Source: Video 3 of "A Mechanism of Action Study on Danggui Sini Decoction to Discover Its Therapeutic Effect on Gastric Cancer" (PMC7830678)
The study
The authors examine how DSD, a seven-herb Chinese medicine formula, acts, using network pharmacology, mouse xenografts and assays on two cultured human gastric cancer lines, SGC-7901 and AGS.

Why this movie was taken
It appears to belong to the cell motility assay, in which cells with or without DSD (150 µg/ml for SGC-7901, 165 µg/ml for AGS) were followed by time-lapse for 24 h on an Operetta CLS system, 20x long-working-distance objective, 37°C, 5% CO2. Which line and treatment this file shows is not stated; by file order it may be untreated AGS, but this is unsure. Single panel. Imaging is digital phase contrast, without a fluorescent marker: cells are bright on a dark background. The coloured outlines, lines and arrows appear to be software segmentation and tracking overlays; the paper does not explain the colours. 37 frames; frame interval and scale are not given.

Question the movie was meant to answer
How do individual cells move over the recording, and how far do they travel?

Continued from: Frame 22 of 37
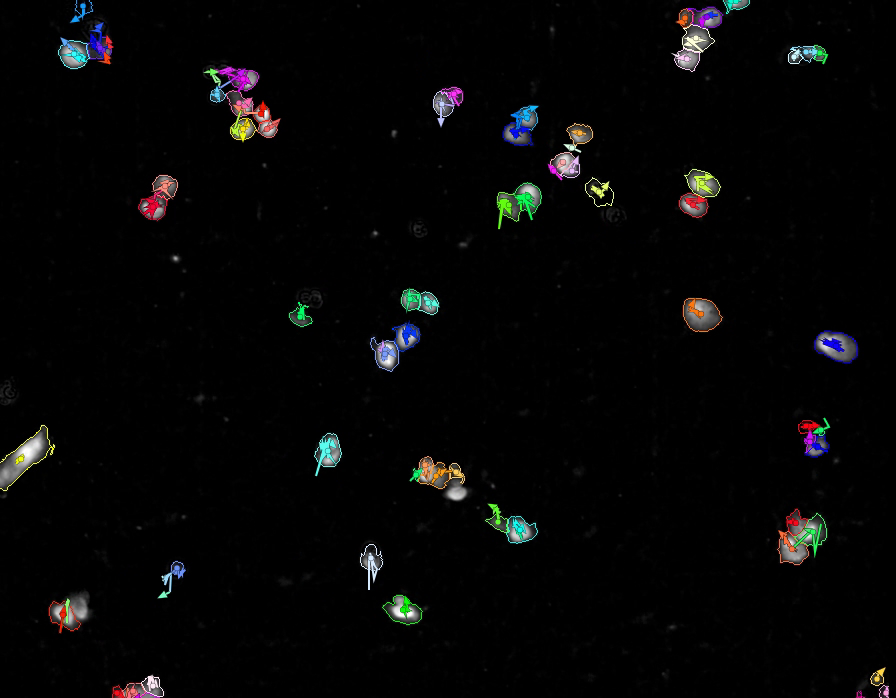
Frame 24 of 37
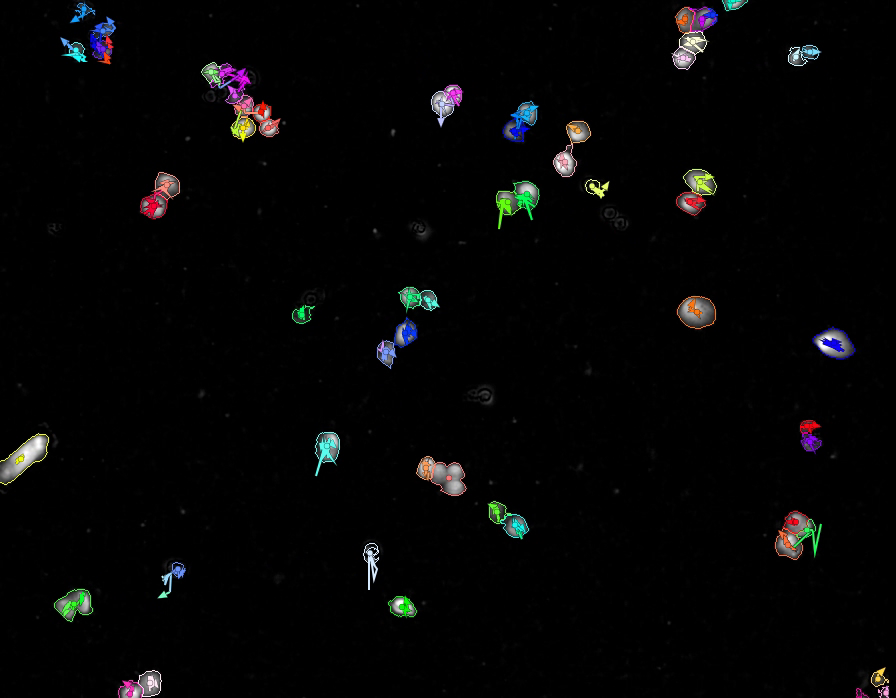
The cells stay anchored while a cohort rounds and divides. In the larger cluster the cell at its left side shows two rings in frames 23 and 24, and the cell at its right side has become ringed. The ringed cell below the upper-right group splits into two clear rings by frame 24; its upper neighbour and the isolated lower-left cell remain single rings, and one cell of the upper-left group shrinks inside a halo. The lower-left cell has now stayed ringed for about six frames, so rounding is not always brief, although rings alone cannot show when mitosis starts or ends.

The row keeps the same four members, three abreast and one below, so its brighter lower lobe is not a new cell. Tracking now gives three of them one shared centre, which cannot measure individual motility. The lower-left pair also persists.

As residual copies clear, the other bodies lie where they were and the right-hand cell is tapered again without travelling. The bridge between the two upper-field neighbours is visible once more, as expected of a stable tether. A ringed object appears abruptly in open space near the centre, more likely a drifting cell or debris than a crawler.

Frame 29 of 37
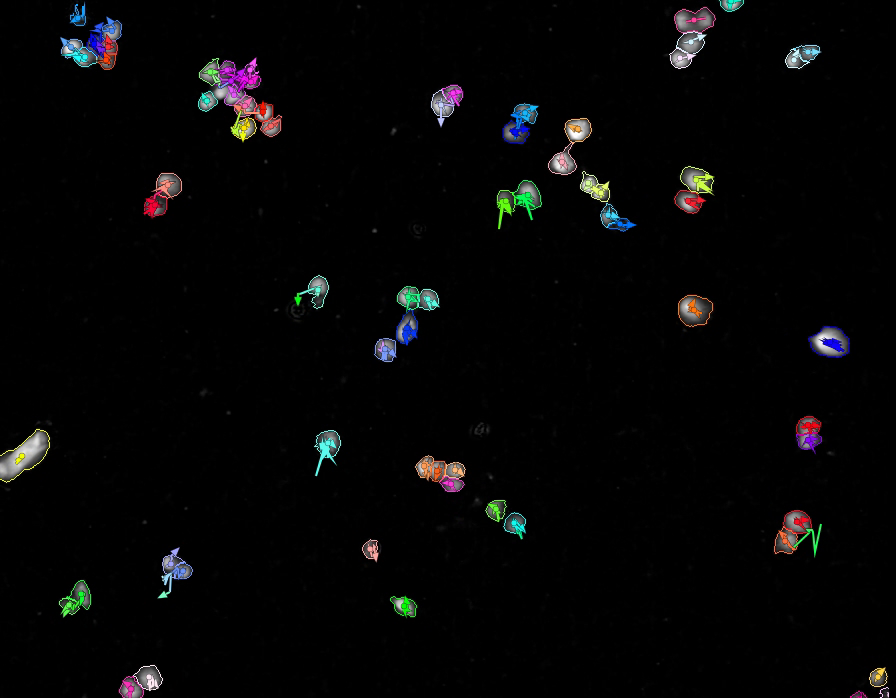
Several divisions reach completion over these five intervals, with almost no crawling. The two ringed cells below the upper-field neighbours each become two touching bodies between frames 25 and 27, so two cells are now four in a short chain. The isolated lower-left cell, ringed since frame 19, resolves into two bodies in frames 25 and 26 and is a solid pair by frame 29. In the larger cluster the left-side daughters are solid by frame 25 and the right-side cell passes through two rings to two bodies by frame 29. One cell of the upper-left group becomes two by frame 27. Left of centre, the daughters of the upper cell refill from frame 26, one smaller and dimmer, and their lower neighbour then rounds to a ring in frame 29, probably the next to divide.

The row persists as four abutting bodies; its changing outlines are tracking errors, not divisions or fusions. The long-empty outline low in the field fills without pairing, so that ring was a rounded object that regained contrast.

The bridge between the two upper-field neighbours persists. A cell in the central group ends more teardrop-shaped, pointing toward the pair above it, perhaps through local protrusion, without leaving its place.

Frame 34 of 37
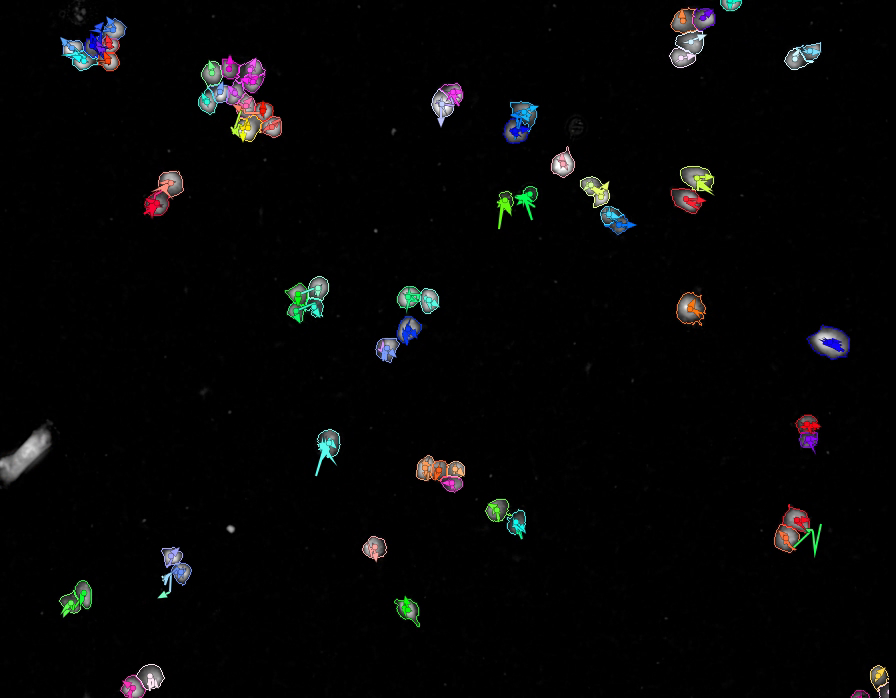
One division can be followed nearly from start to finish. Left of centre, the lower cell is a single ring until frame 31, two rings in frame 32 and two solid bodies in frame 33, beside the two daughters of its former partner. The original pair is now a tight group of four. These are divisions, not hidden neighbours, because each original cell was solid before it rounded and split.

Other cells begin to round. The upper of the two bridged neighbours becomes a ring in frame 33, yet the thin bridge to its partner remains visible, so the tether survives rounding. The touching pair below them shrinks inside halos in frame 34; both may be entering mitosis, though loosening is possible.

The teardrop cell of the central group loses its upward point, holds a short tip to one side through frames 31 to 33, and is nearly rounded again by frame 34. Actin probably pushed out a process that failed to form lasting adhesions.

The notched upper-right body again has two outlines, but it was two cells in earlier frames and was merely outlined as one in frames 29 and 30. The left-edge cell loses its outline, but remains.

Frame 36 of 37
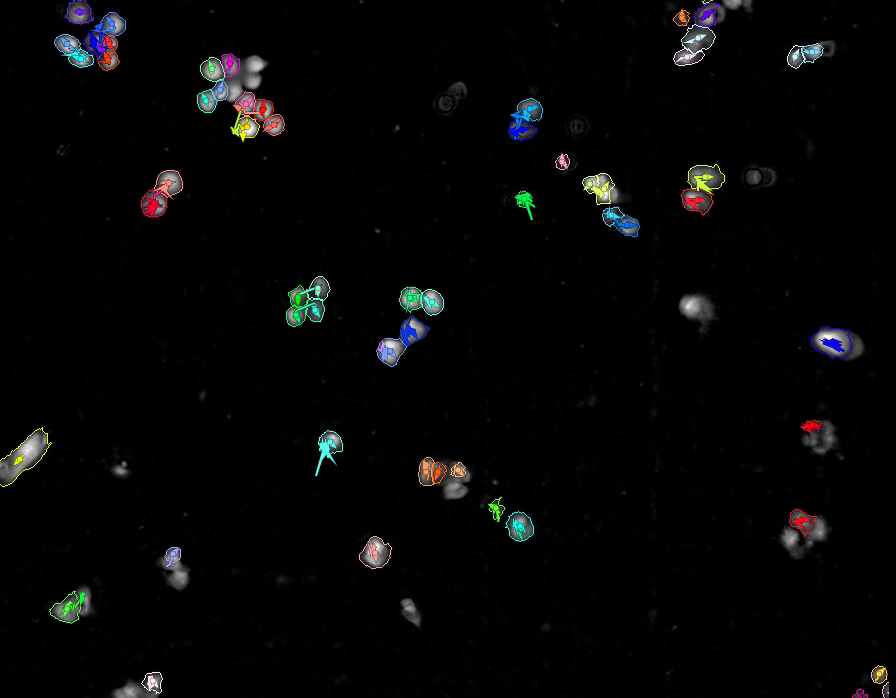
Rounding cells again give the main change, while bodies barely move. The lower bridged neighbour shrinks inside a halo, so both bridged cells are now rounded, and the thread between them is still faintly visible. In the upper-field pair that filled in from a double ring at the start, the lower cell is ringed in frame 35 and the upper one dims by frame 36. If these sisters are entering mitosis together, about 34 intervals separate their two rounds, which would be close to a day if the recording spans 24 h. The pair below the bridged cells stays shrunken. Detachment or death is not excluded for any of them, because none has yet split.

The teardrop cell of the central group raises a sideways point again in frame 35 and keeps it in frame 36. Actin may be pushing out short processes repeatedly, none gaining lasting grip. Above the upper-left group, a large body that was solid early and then faded to a ring is solid again.

In frame 36 many cells gain smeared or lobed margins together, mainly at the right and below. This looks like a weaker return of the optical fault, so the ragged lower-right cells do not establish apoptotic blebbing, and lost outlines do not mean lost cells.

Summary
These gastric cancer cells proliferate in place; they hardly migrate. At fifteen or more sites one solid body shrinks to a ring, the ring becomes two, and two touching bodies fill in. Mitotic rounding and cytokinesis explain this best: a tall round cell probably exceeds what the phase reconstruction can recover. Pairs become fours in the row near the centre (by frame 18) and left of centre (by frame 33), and the larger cluster gains about five cells.

Daughters stay where the mother sat. At least four other rounded cells vanish instead (by frames 4, 13, 18 and 22), probably through detachment or death.

Abrupt swelling in frames 5, 7, 15, 19 and 21, milder in 17 and 36, is an optical or reconstruction fault, as originals persist and most bodies recover. Frame 37 repeats frame 36. If the recording spans 24 h, each interval is about 40 min, though the file does not confirm this.

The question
The movie answers it partly. Individual cells jitter and change shape in place, with no sustained crawling or shared direction of their own. A common rightward shift of roughly a quarter of a cell width builds up by frame 20 and looks like stage drift; once it is removed, ten or so undivided cells I could follow end within about a quarter of a cell width of their start. Division contributes to displacement only by placing daughters side by side.

Path length cannot be trusted. Spurs run to false centres in the fault frames, and identities split, merge or jump when cells divide, round or vanish. Without a scale, distances in micrometres and speeds are unavailable. Other movies from the study show more spread, tapered cells, but their lines and treatments are not stated either, so nothing here shows whether DSD slows motility.

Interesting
First, proliferation goes on without dispersal. In HeLa cells mitosis weakens adhesion to matrix but strengthens adhesion to neighbours (PMC10104879), which may be why daughters stay together. I am fairly sure of the divisions, because the sequence repeats, but chromosomes are unseen. Ringed cells take from about one to six frames to split, so some rounding may be prolonged, which an untreated control and a histone reporter would test. A ring alone is not proof: some refill singly, and in another movie of the study one ring pair persists to the end.

Second, the upper-field sisters seen as a double ring in frame 1 begin rounding together in frames 35 and 36. If this is mitosis, one cell cycle is about as long as the recording; I am unsure, since neither has split. FUCCI reporters over 48 h would test it.

Third, shape is uncoupled from travel. The tapered cell keeps its axis throughout. The left-edge cell turns early, lengthens by about 40% by frame 16, then holds its axis, although it touches the edge of view. A thin bridge links two upper-field neighbours from the first frames to the last, even after both round, so it is a durable tether of unknown type. LifeAct, tubulin and paxillin imaging would show whether these are protrusions, cytokinetic remnants or stable adhesions without traction.

